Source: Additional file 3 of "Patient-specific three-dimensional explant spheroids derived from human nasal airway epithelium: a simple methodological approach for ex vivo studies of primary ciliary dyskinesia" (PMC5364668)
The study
The authors take nasal brush biopsies from healthy people and from patients with primary ciliary dyskinesia (PCD, an inherited disorder of motile cilia), let the cells and cell sheets form free-floating spheroids in culture medium over 1–5 days, and use high-speed video to assess ciliary beat pattern and beat frequency.

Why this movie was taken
It is the patient example, shown alongside two movies of spheroids from healthy people. The spheroid comes from a PCD patient with outer dynein arm deficiency; which patient, and the days in culture, are not stated. Single panel, live, unstained, interference contrast (grey), no fluorescent marker. For analysis, spheroids were held between slide and cover glass, slightly flattened, at room temperature. Recorded at 83 frames per second; 69 frames, so about 0.8 s if every recorded frame is in the file. No clock is printed. Scale bar 100 pixels; size in µm not given.

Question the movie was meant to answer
Do the cilia on this patient's spheroid move, and if so, how and how fast?

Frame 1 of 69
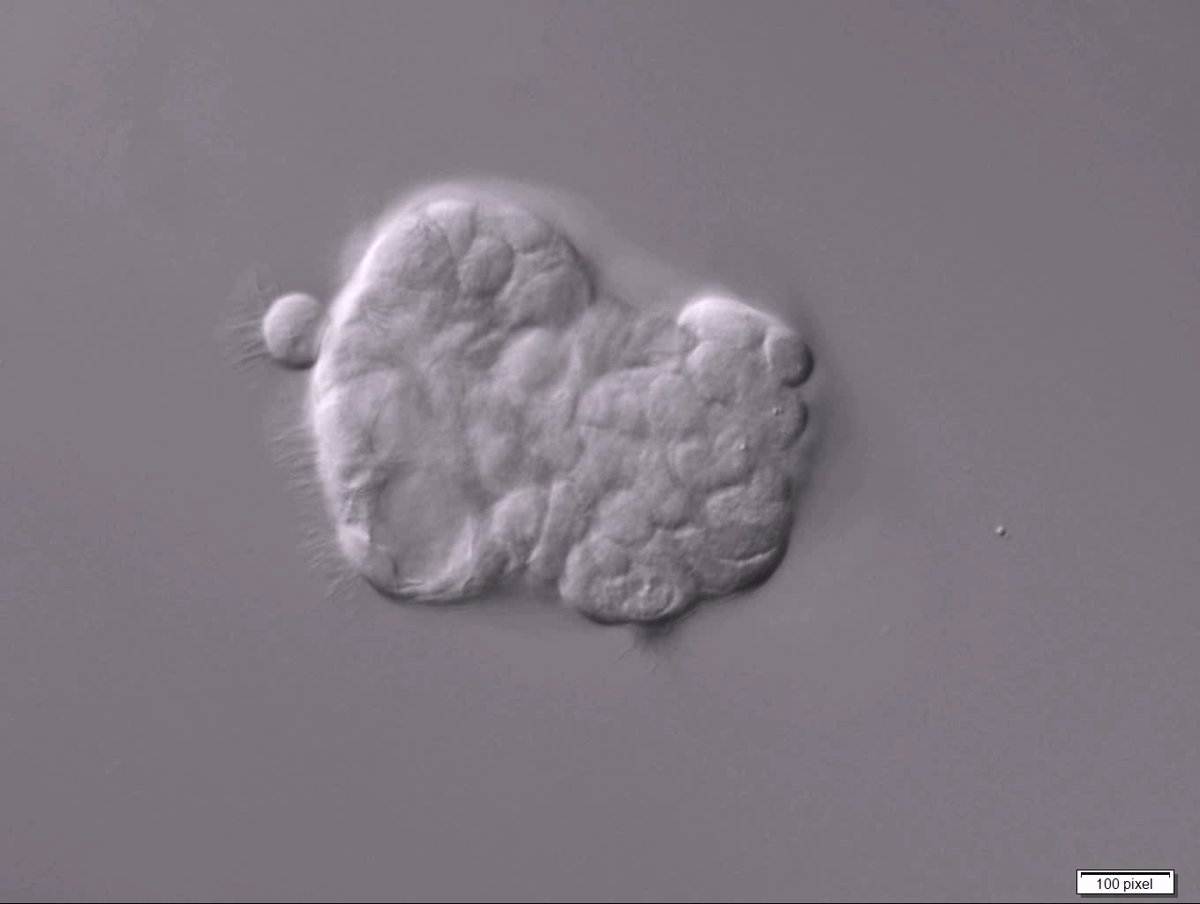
This spheroid is a piece of nasal airway epithelium that has rounded up with its ciliated apical surfaces facing the medium. Separate fringes of cilia stand out from one flank of the larger lobe, from a rounded cell attached beside it, and as a small tuft under the smaller lobe. The rest of the outline shows no clear cilia in this focal plane, so other cells there may be non-ciliated or simply out of focus. The smooth, cell-poor area inside the larger lobe is probably a fluid-filled cavity.

In a healthy airway, dynein arms walk along neighbouring microtubule doublets, and the axoneme converts that sliding into bending. Outer arms supply much of the power and set beat frequency; inner arms mainly shape the bend. Coordinated strokes then move mucus. This patient is deficient in outer arms, how completely is not stated, so the movie asks what motion remains. In other outer-arm patients most cilia are virtually immotile or stiff, though some keep many normally beating cilia (PMC3562218), and a partial defect can leave abundant but slow beating (PMC8835943).

The cells have built cilia of apparently ordinary form, mostly extended and fairly straight, which fits a motor defect rather than failed ciliogenesis. Individual shafts are resolved, compatible with little movement, but one short exposure cannot separate stillness from a beat caught mid-stroke. Healthy cilia, at several beats per second, would complete several cycles within this recording.

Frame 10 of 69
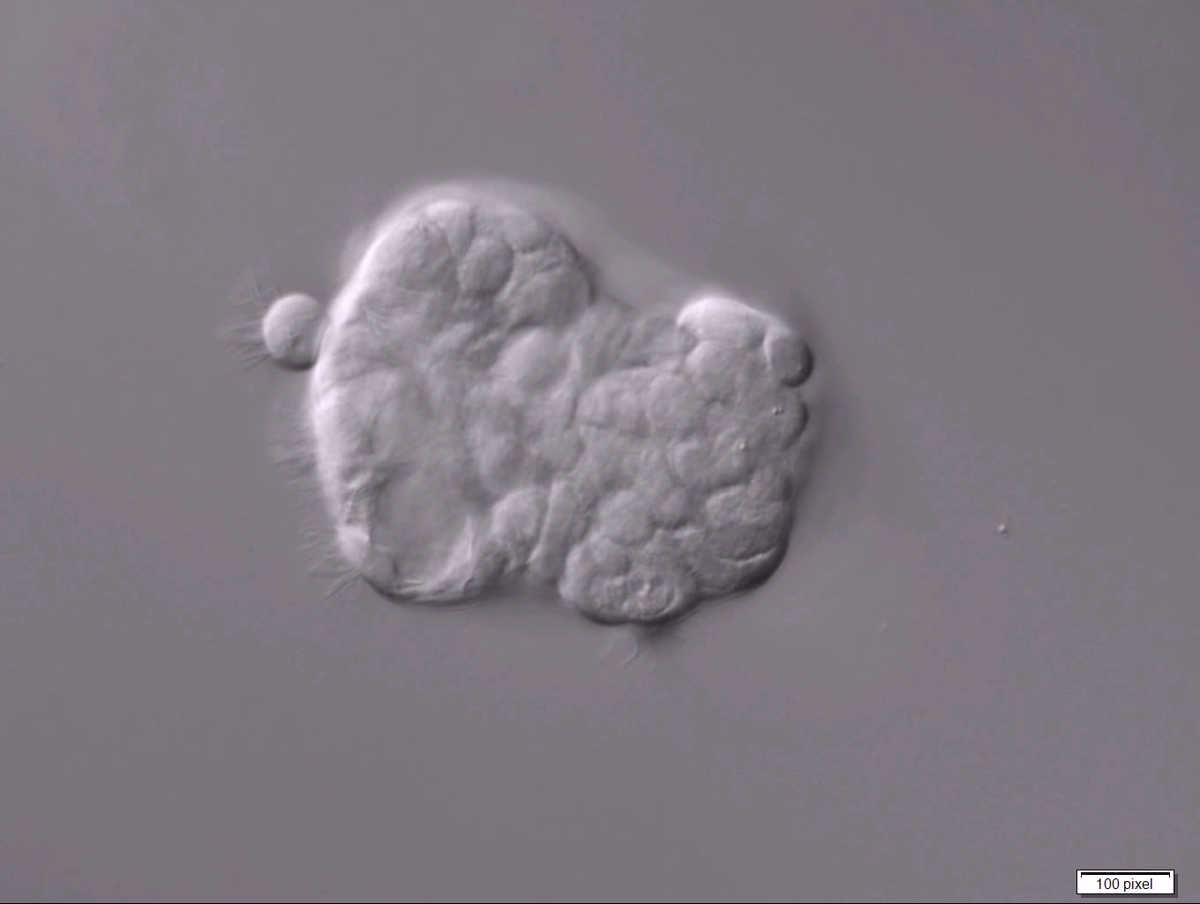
The flank cilia are in fast, continual motion rather than still. Between successive exposures, about 12 ms apart, the mid-flank shafts are already so rearranged that none can be followed, and the lower fringe changes almost as quickly. This overturns my earlier reading that sharply resolved shafts suggested little movement. The tuft under the smaller lobe moves more slowly and smoothly: over about 0.11 s its straight shaft gives way to a fan of curved ones hooked toward the larger lobe. The attached rounded cell keeps its long upper shafts nearly in place, while its lower ones shift in small steps.

Motion confined to the fringes, with only tiny shifts of the cell bodies, means that many axonemes still generate force, probably through inner dynein arms and any outer arms that remain. Fluid drag from active neighbours could move passive shafts too. The tuft's curve builds over several exposures, so its cilia can be followed through time. The flank cilia outrun this frame rate, so comparing two of their postures cannot give a frequency.

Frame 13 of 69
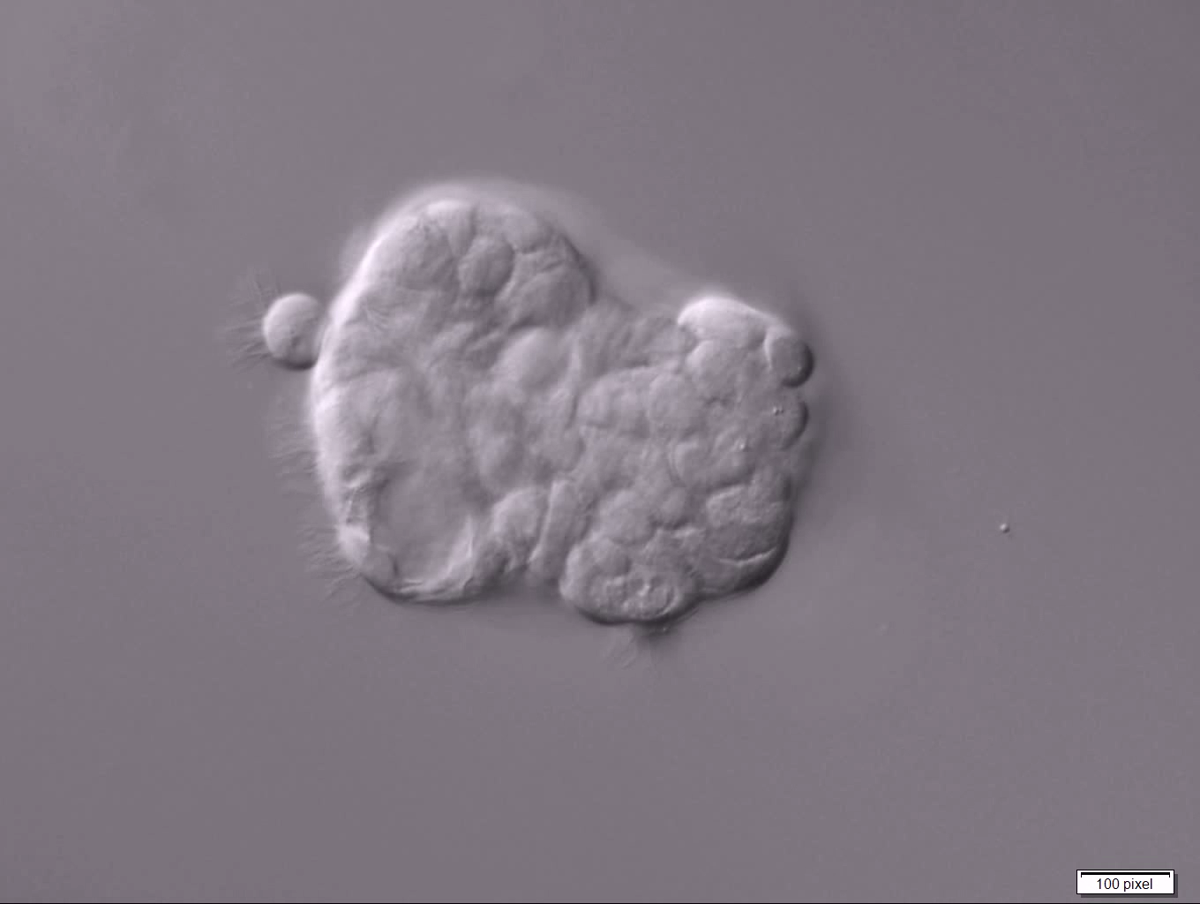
The tuft under the smaller lobe sweeps toward the larger lobe. Over about 36 ms its curved shafts stay visible but shift and bow to that side, so this is bending in the focal plane more than loss of focus. A bright point appears in the tuft near the cell surface, probably a cilium seen nearly end-on or a bend passing through focus.

The flank cilia rearrange at every exposure, so the open, gently hooked mid-flank shafts and the more parallel lower ones at the end of this interval are one instant in a motion too fast to follow, not a completed stroke. The attached rounded cell's long upper shafts hold their fan while its lower shafts change. Motility is therefore uneven: slow enough to follow in the tuft, too fast to follow on the flank. Differences in dynein content, in crowding or in drag could all produce that, and nothing here separates them. A beat frequency still cannot be assigned.

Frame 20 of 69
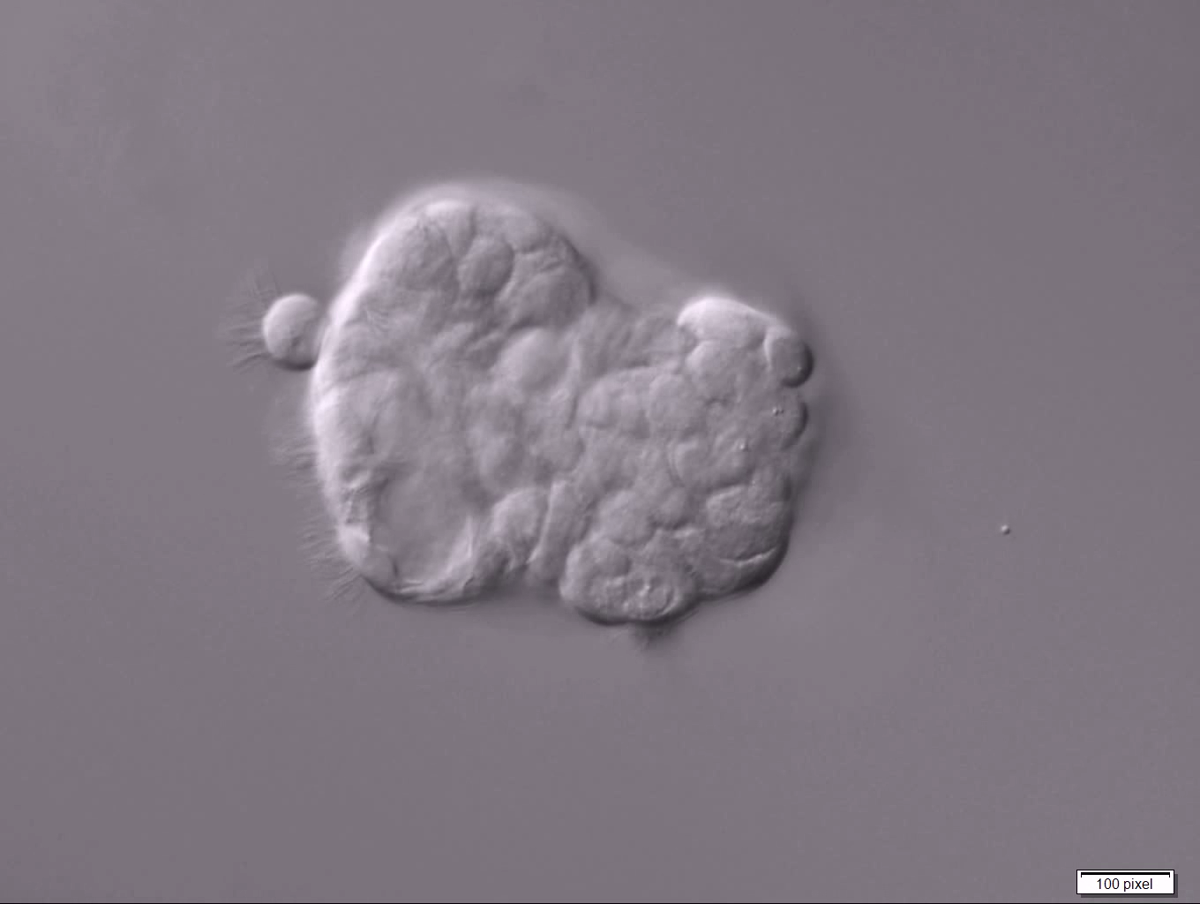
The tuft under the smaller lobe completes its sweep toward the larger lobe. Over about 84 ms its curved fan bows further and then lies down close to the cell surface, ending as a short shaft beside the dark stub. The shafts can be followed into this leaning posture, so the fan's disappearance is mainly a stroke in the focal plane, with some tilt out of focus as they shorten. The bright point near the base persists for about four exposures and then fades. Residual dynein force most probably drives the sweep.

The flank cilia go on rearranging between every pair of exposures, so the tighter bundle seen midway along the flank at the end cannot be read as the return of an earlier posture. The attached cell's lower shafts keep shifting while its long upper ones hold. A small particle far out in the medium barely moves, showing no strong flow there, though it is too distant to test flow at the cilia.

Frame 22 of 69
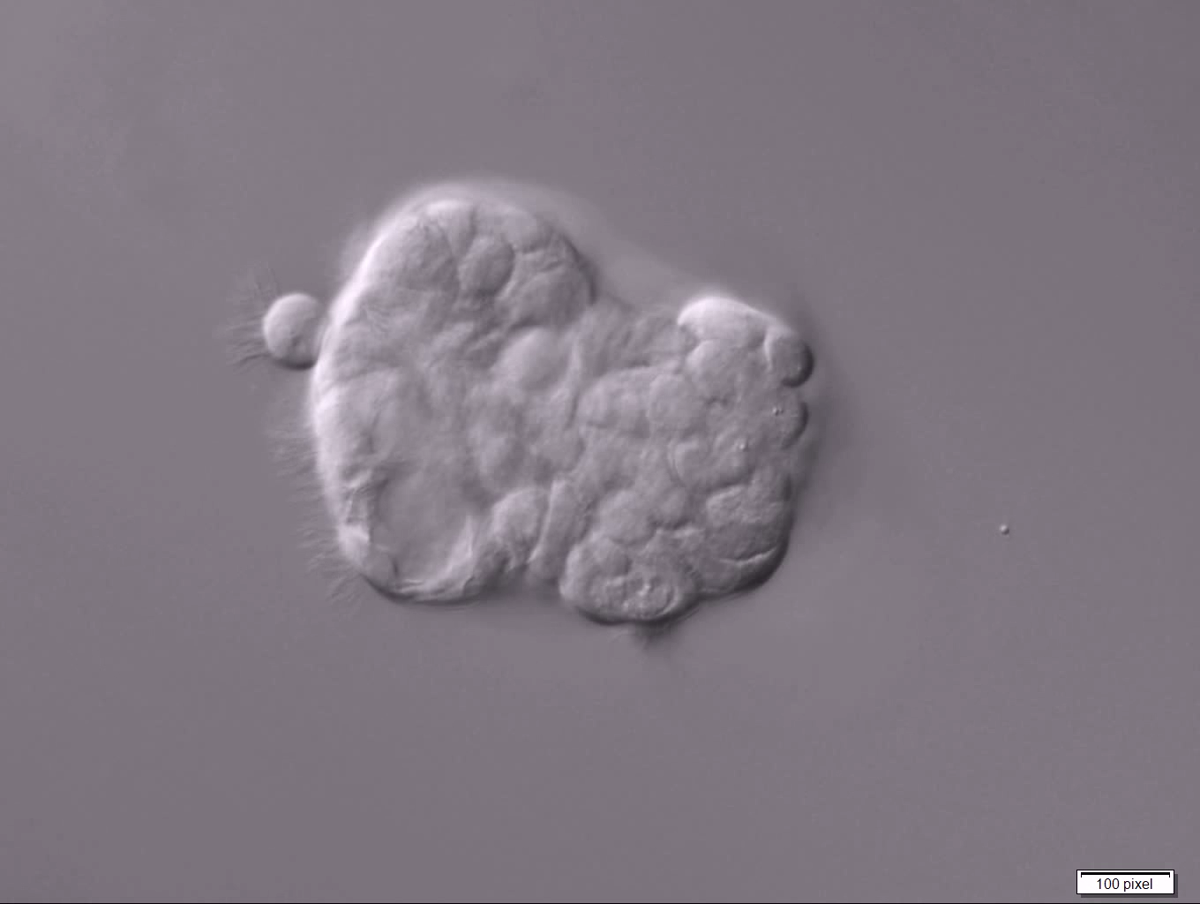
The tuft under the smaller lobe stays leaned over beside its stub, so its stroke has reached a slow phase or a pause. Over the same 24 ms the flank cilia rearrange twice. They end with separate mid-flank shafts whose tips hook toward the lower end of the lobe, and with lower shafts lying more nearly parallel. Every exposure brings a rearrangement of this size, so this posture need not be a special shared stroke.

The contrast between a tuft that barely changes and a flank that changes completely shows that ciliated cells of one spheroid run at very different speeds. Residual dynein force, probably mainly from inner arms, would still have to bend the flank axonemes fast. The attached cell's lower shafts change little here and look slightly more curved. Flank postures picked from separate moments cannot be turned into a rate, because the motion between them is not resolved.

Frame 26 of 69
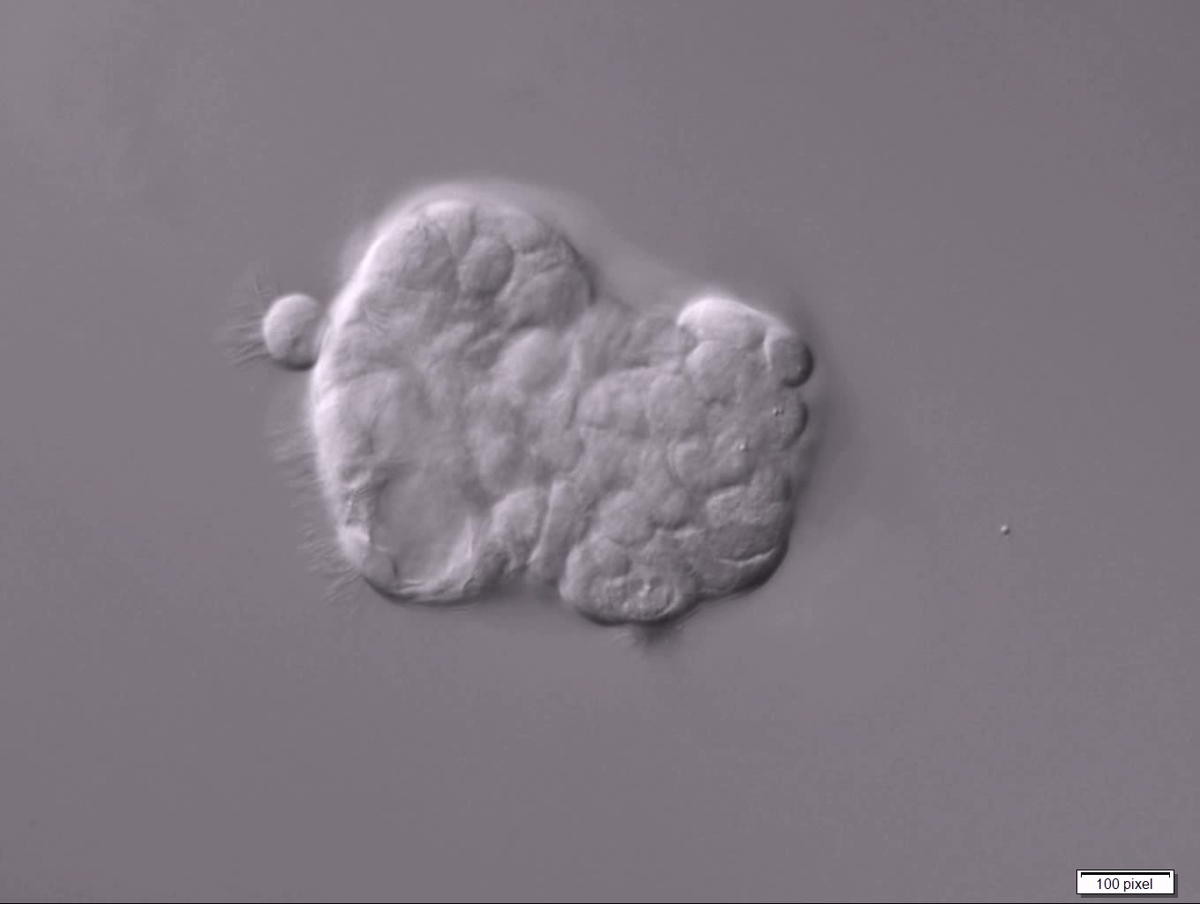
The tuft under the smaller lobe begins to lift from its leaning posture. Over about 48 ms the shaft lying along the cell surface is joined by shorter curved ones standing further out beside the stub. The slow phase seen before was therefore one stage of a longer excursion. Elastic recoil, dynein force on the opposite side of the axoneme, or both could start the return.

The flank cilia rearrange at each exposure throughout. Their tighter mid-flank bundle and less parallel lower shafts at the end are one sample of that motion, not a recovery from the posture seen before. Gaps between such look-alike postures carry no frequency, because the pattern is already lost after a single exposure. The attached cell's long upper shafts hold their fan while its lower ones keep shifting.

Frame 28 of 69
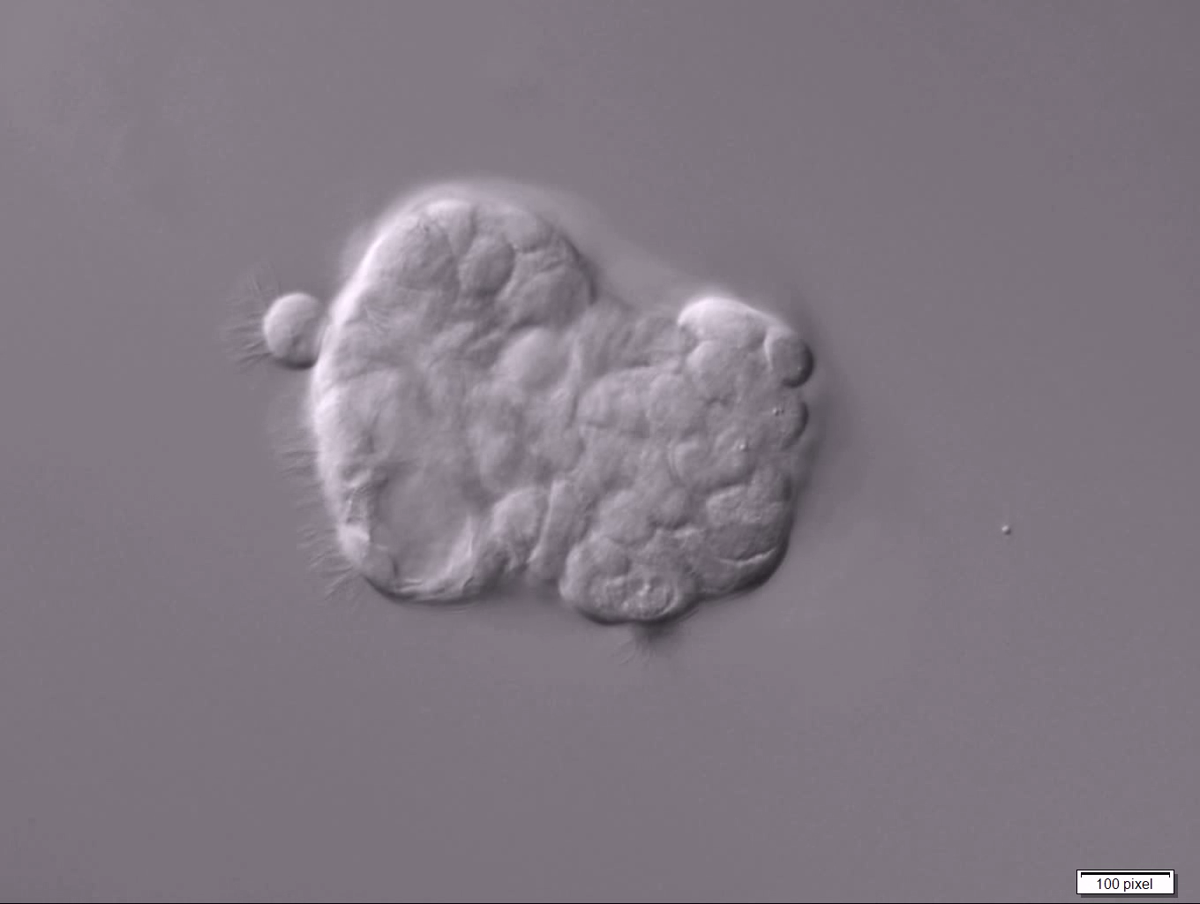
The tuft under the smaller lobe swings out from the cell surface. Within about 24 ms its leaned-over shafts are replaced by several that stand out beside the stub with tips hooked toward the larger lobe. This continues the return begun in the last interval and is bending in the focal plane at least in part.

The whole spheroid also rocks slightly, turning by about a tenth of a degree, which carries the attached cell away from the flank's lower end by roughly 2% of its diameter. The opposite side of the spheroid turns with it, so this is rotation rather than a sideways shift of the image. Ciliary thrust could produce it, though stray flow between slide and cover glass could too.

The flank cilia rearrange at every exposure, now showing more separate shafts. Their coordination cannot be judged when no shaft can be followed. The attached cell's upper fan changes little.

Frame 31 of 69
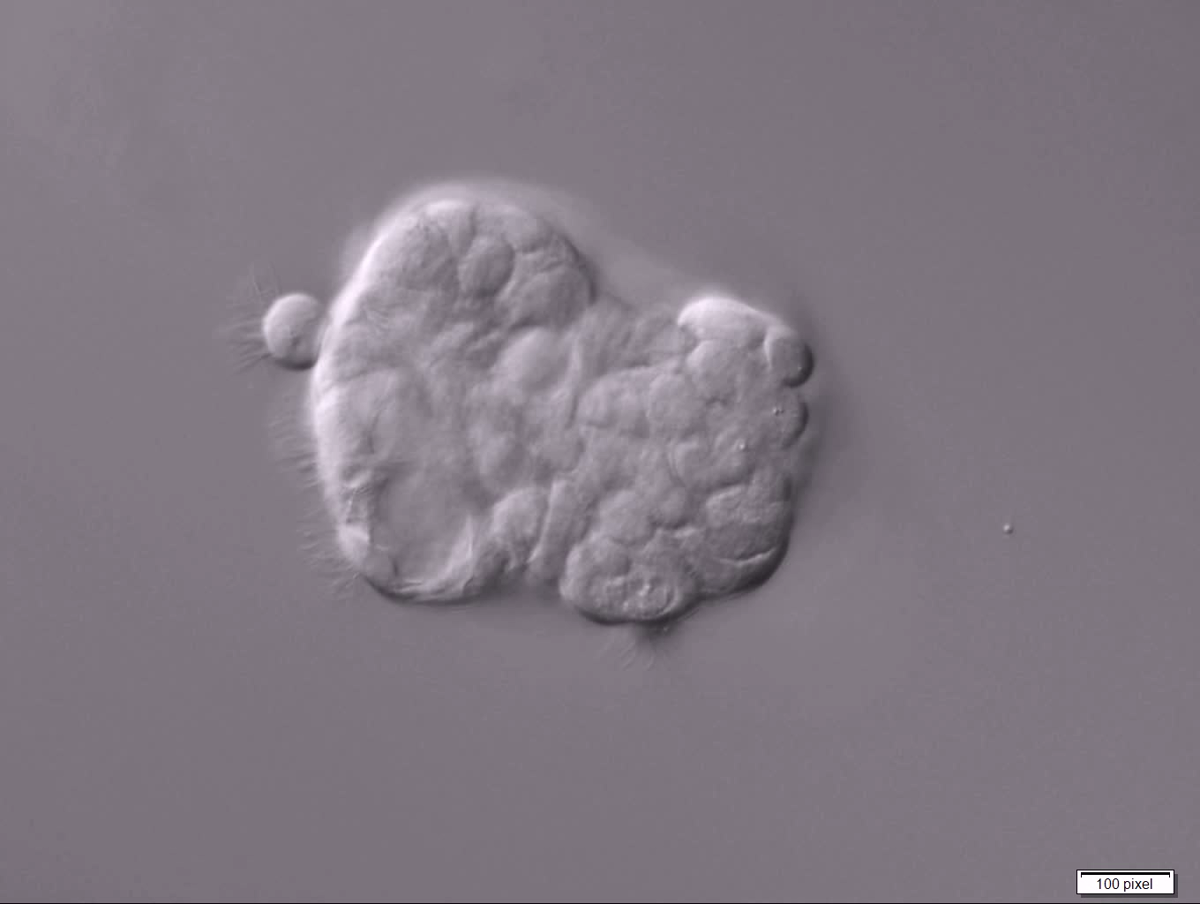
The tuft under the smaller lobe reaches its extended posture. Over about 36 ms the shafts that had just swung out become a clearer fan, each hooked toward the larger lobe, building from one exposure to the next. The bright point near its base also returns, about 0.2 s after it first appeared. A similar fan stood here about 0.25 s ago. The two gaps agree on roughly 4–5 beats per second if each is one cycle. That is plausible for cilia short of outer arms at room temperature, but one return cannot establish a rhythm.

The flank cilia of the larger lobe keep rearranging at each exposure, so their slanting mid-flank groups and shorter-looking lower fringe are momentary. The lowest shafts probably bend or tilt out of focus. The attached cell's upper fan shifts only slightly while its lower shafts move. Tuft and flank thus work on different time scales within one spheroid.

